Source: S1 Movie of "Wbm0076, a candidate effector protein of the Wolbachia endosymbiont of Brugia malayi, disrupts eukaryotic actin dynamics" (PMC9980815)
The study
Wolbachia lives inside the cells of the parasitic worm Brugia malayi. Neither is easy to manipulate genetically, so the authors express the Wolbachia protein Wbm0076 in budding yeast (Saccharomyces cerevisiae) and test what it does to actin and endocytosis.

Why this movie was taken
It is a control. The yeast carry an empty vector instead of the Wbm0076 gene and, as far as the caption tells, no β-estradiol inducer was added. Green is Sla1-GFP, an endocytic vesicle coat protein; red is Abp1-mCherry, a protein that binds actin filaments in cortical actin patches; overlap looks yellow. Live cells on a coated coverslip were filmed by two-color TIRF microscopy, which shows only fluorescence close to the coverslip. Single panel. The printed clock (min:s) runs from 00:00 to 05:53, about 1 s per frame; the caption instead says 352 s at 3 frames/s. The length of the scale bar is not stated for the movie.

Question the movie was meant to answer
How do the green and red signals behave over time, separately and relative to each other, in control cells?

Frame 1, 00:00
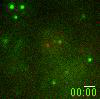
These budding yeast are taking up membrane at their surface through clathrin-mediated endocytosis, and each compact spot on the coverslip-facing cortex is probably one endocytic site, or a few too close to separate. In yeast generally, Sla1 joins the coat tens of seconds before internalization, binding cargo and helping to restrain Las17, the yeast WASP. Once that restraint lifts, Arp2/3 builds a branched actin network, which Abp1 binds. The network drives the membrane inward against turgor pressure; the vesicle pinches off, then coat and actin disassemble. A normal site should therefore show Sla1 alone, a brief overlap with Abp1, then loss of both, with inward movement out of the thin TIRF layer contributing to the fading. This empty-vector control sets that baseline for judging Wbm0076.

At this instant the sites appear to be at different stages. Sla1 dominates about half a dozen spots of unequal brightness, including a cluster of three, consistent with coats assembled before much actin. Near the middle of the field, one faint spot is richer in Abp1, possibly a late site, beside a dim spot that looks mainly Sla1 within a haze containing both proteins. That haze is probably unassembled cytosolic protein plus background. One frame cannot give order or lifetime, and cell outlines are not visible.

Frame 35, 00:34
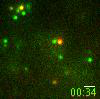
Individual sites are now passing from coat to actin, and the order matches normal yeast endocytosis. The clearest is the right-hand site of the central pair, the dim coat seen at the start: it builds up Sla1 over the first 17 s or so, holds it to 29 s, then becomes strongly Abp1-rich by 32 s. Branched actin therefore assembled there within about 3 s, probably once Las17 was released from restraint. Its neighbour, similarly Sla1-rich, has gained no obvious Abp1, so the trigger acts site by site.

Two sites in the cluster and the lowest site also go from mostly Sla1 to overlap, but more gradually; the cluster's outermost then dims, probably through disassembly or inward movement. New Sla1 spots appear in the cluster and below the pair, so coats keep being initiated.

The Abp1-rich spot beside the central coat flickers out within about 10 s, consistent with a late site.

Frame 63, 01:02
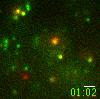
Endocytic sites are now completing the cycle, and the coat goes before the actin. At the right-hand site of the central pair, Sla1 drains from about 46 s while Abp1 stays strong to 50 s; by 53 s Sla1 is nearly gone and Abp1 is fading. Abp1 flares there again at 55-56 s, then a faint patch slips away and is lost by 62 s. This fits vesicle internalization and uncoating followed by actin disassembly, although a vesicle leaving the TIRF layer would also dim. The main Abp1 phase, about 22 s, is only a little longer than the roughly 18 s measured for Abp1-RFP in another wild-type strain (PMC4114835), so one event could account for it; the flare may be a second, small burst or the vesicle moving.

The left-hand neighbour stays Sla1-rich until 53 s, then turns Abp1-rich by 57 s: the same fast switch after a longer wait. The site below the pair and two in the cluster also gain Abp1, while a cluster site already carrying both vanishes.

Abp1-rich patches without obvious Sla1 come and go at lower left, one bright at about 45 s and another by 62 s; they may be internalized vesicles still wrapped in actin.

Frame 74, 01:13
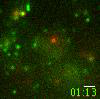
Several endocytic sites are finishing together, and two repeat the coat-first order. At the left-hand site of the central pair, Sla1 fades from about 66 s while Abp1 stays strong, leaving a shrinking Abp1-rich remnant at 73 s. Its Abp1 phase is already about 19 s and not over, so it is close to its neighbour's. The site below the pair shifts toward Abp1 as Sla1 falls, then vanishes between 69 and 71 s. Uncoating probably precedes actin turnover at both, though inward movement through the TIRF layer would add to the dimming.

The lower-left Abp1 patch moves sideways, unevenly and by roughly half a scale bar overall, while fading, and is nearly lost by 73 s. The neighbouring Sla1 spot stays put, so this supports an actin-wrapped vesicle that has left its site; in yeast generally, such vesicles travel along actin cables to early endosomes (PMC4775215).

Replacement continues: Sla1 spots appear or strengthen at the left edge, upper right and left of the central pair. In the cluster, the Abp1-rich site dims while its Sla1-rich neighbour still shows no obvious Abp1, so timing remains site-specific.

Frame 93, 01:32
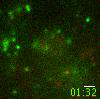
Endocytic sites are finishing the cycle while others start it. The left-hand site of the central pair keeps a strong Abp1 remnant to 76 s, which shifts slightly and fades by about 81 s, an Abp1 phase of about 25 s. This fits a vesicle pulling away as its actin disassembles. A site at far right repeats the order more slowly: the overlap it had carried since about 40 s leaves Abp1-rich material by 76 s, which then fades.

In the cluster, a site that had held both proteins since about 56 s fades from 80 s and is gone by about 86 s. Another gains Abp1 by 78 s and stays in overlap to about 91 s, with no clear Abp1-only stage. It vanishes at 92 s, just as coats at the left edge suddenly sharpen, so a shift in focus or in contact with the coverslip may have removed it rather than internalization. The brightest Sla1 site beside them persists, as does the upper-right one, so coat waiting times vary widely, probably reflecting differences in cargo loading or Las17 release.

Two lower sites move into overlap, renewing the pool; the sudden sharpening at the left edge cannot be read as new coat assembly.

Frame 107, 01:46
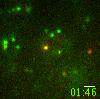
The central endocytic site goes from coat to actin assembly within a few seconds. Sla1 is visible there from 93 s and stays without obvious Abp1 to 101 s; Abp1 joins at about 102 s and is strong by 105 s. The coat came into view in the same second or two in which many other sites abruptly brightened or dimmed, so a shift in focus or cell contact probably revealed it and its real wait may exceed the 10 s seen. Sla1 is still present at 106 s, so uncoating has not yet finished. Three Sla1 sites nearby strengthen or appear with little Abp1; the one to the lower right emerges only from about 97 s, so it is the better candidate for new assembly.

Older sites are finishing: the lower-right one becomes more Abp1-rich as it dims, while the lower-left one fades from overlap with no clear Abp1-only stage.

The long-lived upper-right coat and the cluster's brightest one lose about half their Sla1 at 92-94 s without visible Abp1. Because left-edge coats brighten at the same moment, a shift of the imaged layer explains this better than stalled coats shedding Sla1; their slower later decline could be either. At far right, diffuse Abp1 condenses into a bright patch with no obvious Sla1 beforehand, perhaps actin on a vesicle, or on a site whose coat lay outside the TIRF layer.

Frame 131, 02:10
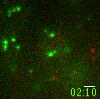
Endocytic sites keep moving from coat to actin, and the central one now completes the coat-first order. Its Sla1 drains away from 110 s, leaving mainly Abp1 by 116 s, and the patch is lost by about 121 s. Its Abp1 phase lasted about 16 s, shorter than the earlier central pair's and close to the roughly 18 s reported for Abp1-RFP in other wild-type yeast (PMC4114835). This fits uncoating and then actin disassembly, though inward movement out of the TIRF layer could contribute.

The site to its lower right holds Sla1 without obvious Abp1 to 114 s, then shows strong overlap by 117 s, so actin assembled there within about 3 s. Both proteins fade together by about 129 s; any Abp1-only stage was too brief or too dim to resolve. The right-hand of the two upper central coats also turns over, losing Sla1 from 113 s and leaving weak Abp1 that is gone by 130 s.

Between the central site and its lower-right neighbour, a new coat appears by 114 s and grows without Abp1, while the left-edge coats and the other upper central one persist, still apparently waiting. At far right, Abp1 fades, recovers and ends as two patches without clear Sla1, suggesting successive or moving actin structures rather than one long event.

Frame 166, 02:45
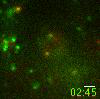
Neighbouring endocytic sites in the central group are now switching to actin one after another. Three closely spaced Sla1 coats gain Abp1 in turn: the right-hand one from 143 s, strongly by 146 s, the middle one by 146-148 s, and the left one, which became distinct at about 137-142 s, by 155 s. The first two disappear in the same order, by about 160 and 163 s, and the third is a small, Abp1-containing remnant at 165 s. Each Abp1 phase lasts roughly 15-20 s. The sequence may reflect staggered coat ages rather than signalling between sites.

The upper central coat, which had waited since before 130 s, still lacks obvious Abp1 at 148 s, shows overlap by 152 s, is Abp1-rich by 158 s and is nearly gone at 165 s, so a long wait does not prevent actin assembly and turnover once triggered.

Abp1 patches without clear Sla1 move among these sites, most brightly at 141 s beside the right-hand coat, perhaps actin-wrapped vesicles leaving.

Timing still varies: the outermost upper-left site keeps Abp1 from about 137 s to the end of this interval, the left-edge coats mostly still wait, and a coat right of the central group forms and fades without clear Abp1, perhaps an abortive site. Sla1 gathers at several lower sites, renewing the pool.

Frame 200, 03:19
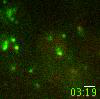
Endocytic sites in the central group have turned over, and new coats are taking their place. The last remnants there are nearly gone by 171 s. A broad Sla1 haze is present at about 182 s and persists, blurred and without obvious Abp1, to 198 s; it then sharpens within a second or two at 199 s. Coats at upper left sharpen at the same moment while two lower ones blur and dim, so the imaged layer or the cells' contact with it has shifted. Coats had probably been recruited during those 17 s, but their growth rate and peak cannot be read from the brightening. A weaker Sla1 spot above it was already compact by 188 s.

The outermost upper-left site again loses coat before actin, becoming Abp1-rich by 176 s and vanishing at about 182-184 s. Its Abp1 phase, about 45 s in all, hints at successive events at one spot.

Left of centre, an Abp1 patch appears by 174 s without clear prior Sla1 and is lost by about 184 s. It could be actin on an internalized vesicle or at a site whose coat was too dim or out of TIRF range.

Most left-edge coats still wait, though the rightmost gains some Abp1 from about 179 s. The lowest coats show no clear Abp1 burst, and their dimming at 199 s need not mean that they shed their coats.

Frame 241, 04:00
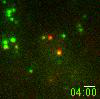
Two adjacent endocytic sites in the central group go through the coat-to-actin switch one after the other. The blurred central patch resolves into two coats by 201 s as the field finishes sharpening. The upper one carries Sla1 without obvious Abp1 to 213 s, overlaps by 216 s, is Abp1-rich by 226 s and is gone by about 232 s, an Abp1 phase of about 18 s. The lower still looks like coat at 224 s, gains Abp1 at 226-227 s, carries a lot by 230 s, and is losing Sla1 at 240 s. Such close neighbours switching separately again suggests that actin is triggered locally, though shared timing cues can't be excluded.

The coat above them and to the left, also brought into view by the sharpening, holds Sla1 to about 220 s, then adds Abp1 by 230 s and is mostly Abp1 by 240 s. A dim neighbour beside it, visible by 220 s, gains modest overlap.

Most left-edge coats still wait. The rightmost, with some Abp1 since before 200 s, dims but persists, so it has not completed a clear actin burst.

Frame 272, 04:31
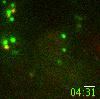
Endocytic sites in the central group are finishing their actin phase while fresh coats form nearby. The lower of the two adjacent sites loses Sla1 ahead of Abp1, is Abp1-rich at 245 s and is gone by 247 s, about 20 s after Abp1 was first visible. The site above and to the left fades by 248 s, also coat first; its dim neighbour gains Abp1, turns Abp1-rich by 247 s and leaves the last faint remnant at about 250 s. Faint Abp1 patches without clear Sla1 flicker nearby at about 258 and 266-270 s. Sla1 gathers into two new spots, the clearer emerging at about 264 s and brighter by 271 s. The coat above it has persisted throughout without obvious Abp1.

Actin is now reaching the left-edge group, where coats had mostly waited. One site becomes Abp1-rich by 271 s; two others gain Abp1 while keeping much of their Sla1, one of them from about 250 s, and bright neighbours stay coat-only. Long-waiting coats there therefore remain competent for actin assembly, probably triggered individually. The rightmost site loses Sla1, leaving weak Abp1 by 261 s, and is nearly gone by 266 s, perhaps a weak burst. The lowest coat dims slowly with only slight overlap, so internalization there is uncertain.

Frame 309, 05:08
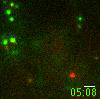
Two central endocytic sites complete the cycle in turn, and the older coat goes first. The upper one, Sla1-only through the previous interval and until about 279 s, overlaps strongly with Abp1 by 283 s and is lost by 302 s. The lower, a coat since about 265 s, gains slight Abp1 at 290 s, is Abp1-rich by 300 s and gone by 306-308 s. Both Abp1 phases last roughly 15-20 s. The dim coat below fades without clear Abp1, leaving this area without distinct coats at 308 s.

At the left edge, the Abp1-rich site takes about 30 s to disappear, while a lower site loses Sla1 first and leaves a faint Abp1 remnant. The topmost coat gains Abp1 gradually and a long-waiting bright one begins to by 308 s, so triggering remains individual. The upper sites there blur and recover at 284-290 s while the central ones stay sharp, so that brief dip is probably movement or focus rather than turnover.

At lower right, Abp1 appears by 302 s and intensifies by 308 s without visible Sla1. Brightening suggests actin still assembling, perhaps where the coat is too dim or has left TIRF range, though an actin-coated vesicle moving into the layer would look similar.

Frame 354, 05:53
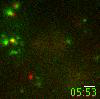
Endocytic sites are still cycling as this control ends, though not all on the same schedule. At upper right, the lower site gains Abp1 by 316 s, is Abp1-rich by 323 s and fades to a remnant at 338 s, repeating coat loss before actin loss. Its upper neighbour overlaps briefly and is nearly gone by 332 s, while a new coat forms beside it.

At the left edge, the long-waiting bright site overlaps strongly by 316 s yet keeps both proteins at 353 s. Over 35 s of overlap suggests several unresolved events or slow internalization. Its neighbour remains coat-rich, so triggering is still individual. A smaller coat above them carries weak Abp1 throughout and is gone by 351 s.

The lower-right Abp1 patch stays in place until about 338 s, some 35-40 s in all, without clear Sla1, which weakens my idea of a vesicle entering the layer; repeated actin assembly at one spot is possible. Two other Abp1 signals appear without clear Sla1: one near the centre for about 5 s around 322 s, and one at lower left that flickers and shifts from about 343 s and is bright at 353 s. The baseline is therefore mostly coat-first, but includes actin-only and possibly stalled sites.

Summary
Yeast internalize membrane at small cortical sites. In yeast generally, Sla1 joins the coat and helps restrain Las17; once that restraint lifts, Arp2/3 builds the Abp1-bound actin that drives the membrane inward. Here, sites at different stages were present at 0 s, and new coats kept replacing finished ones to 353 s. The central pair switched from coat to actin at about 29-32 s and 53-57 s, then lost Sla1 before Abp1. Later central sites repeated this order, including one at 93-121 s, three neighbours at about 143-168 s and two adjacent sites at 214-246 s. Clear central Abp1 phases lasted roughly 12-23 s at half-maximum, around the 18 s reported for Abp1-RFP elsewhere (PMC4114835). In another group, coats waited for minutes before several gained Abp1 from about 250 s; one still carried both proteins at 353 s. Some coats faded without Abp1, and some Abp1 patches lacked visible Sla1. Sudden changes at 92-93 s and 199-201 s altered many sites at once and reflect a shift in focus or coverslip contact, not endocytosis.

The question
The movie answers this partly: clearly for order at well-resolved sites, less so for lifetimes. Separately, Sla1 forms mostly stationary spots lasting from about 25 s to minutes, while Abp1 patches are usually briefer and sometimes drift. Relative to each other, Sla1 typically comes first, Abp1 joins within about 2-5 s at the clearest sites, then Sla1 fades ahead of Abp1. Frames at 28-34, 57-73, 104-122 and 214-246 s show this best; 240 s captures overlap and Abp1-rich stages side by side. Exceptions appear at 130 s (both lost together), 141 and 308 s (Abp1 alone) and 353 s (long overlap). Inward movement mimics disassembly in TIRF, layer shifts mimic coat gain or loss, crowded sites merge, and the caption's frame rate conflicts with the clock. Without the Wbm0076 movie, no effect can be judged.

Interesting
1. Coat waiting times vary widely, from roughly 15-20 s at some central sites to over three minutes in the persistent group. Elsewhere, early coat stages are variable but timing after Las17 and Sla1 arrive is described as highly predictable (PMC12332068), so minute-long Sla1 spots are unexpected. Merged successive coats, a cargo or Las17-release checkpoint, or differences between cells could explain them. I am confident of the variation and unsure of the cause. Tracking sites with labelled cargo, Las17 and cell outlines would test it.

2. Some Abp1 patches show no clear Sla1: several moved, as at 62-73 and 131-141 s, another stayed put at 302-338 s, and one is bright at 353 s. They may be actin on internalized vesicles, which in yeast travel along actin cables (PMC4775215), repeated assembly at one spot, or sites with undetected coats. I am moderately sure they are real. Three-dimensional imaging with a second coat marker would help.

3. A few coats fade without visible Abp1, such as one right of the central group at about 130-166 s, suggesting abortive sites. Confidence is low: the losses at 92-94 s and 199-201 s coincide with field-wide shifts, and weak Abp1 could be missed. Imaging an early coat protein, cargo and membrane position together would distinguish these.

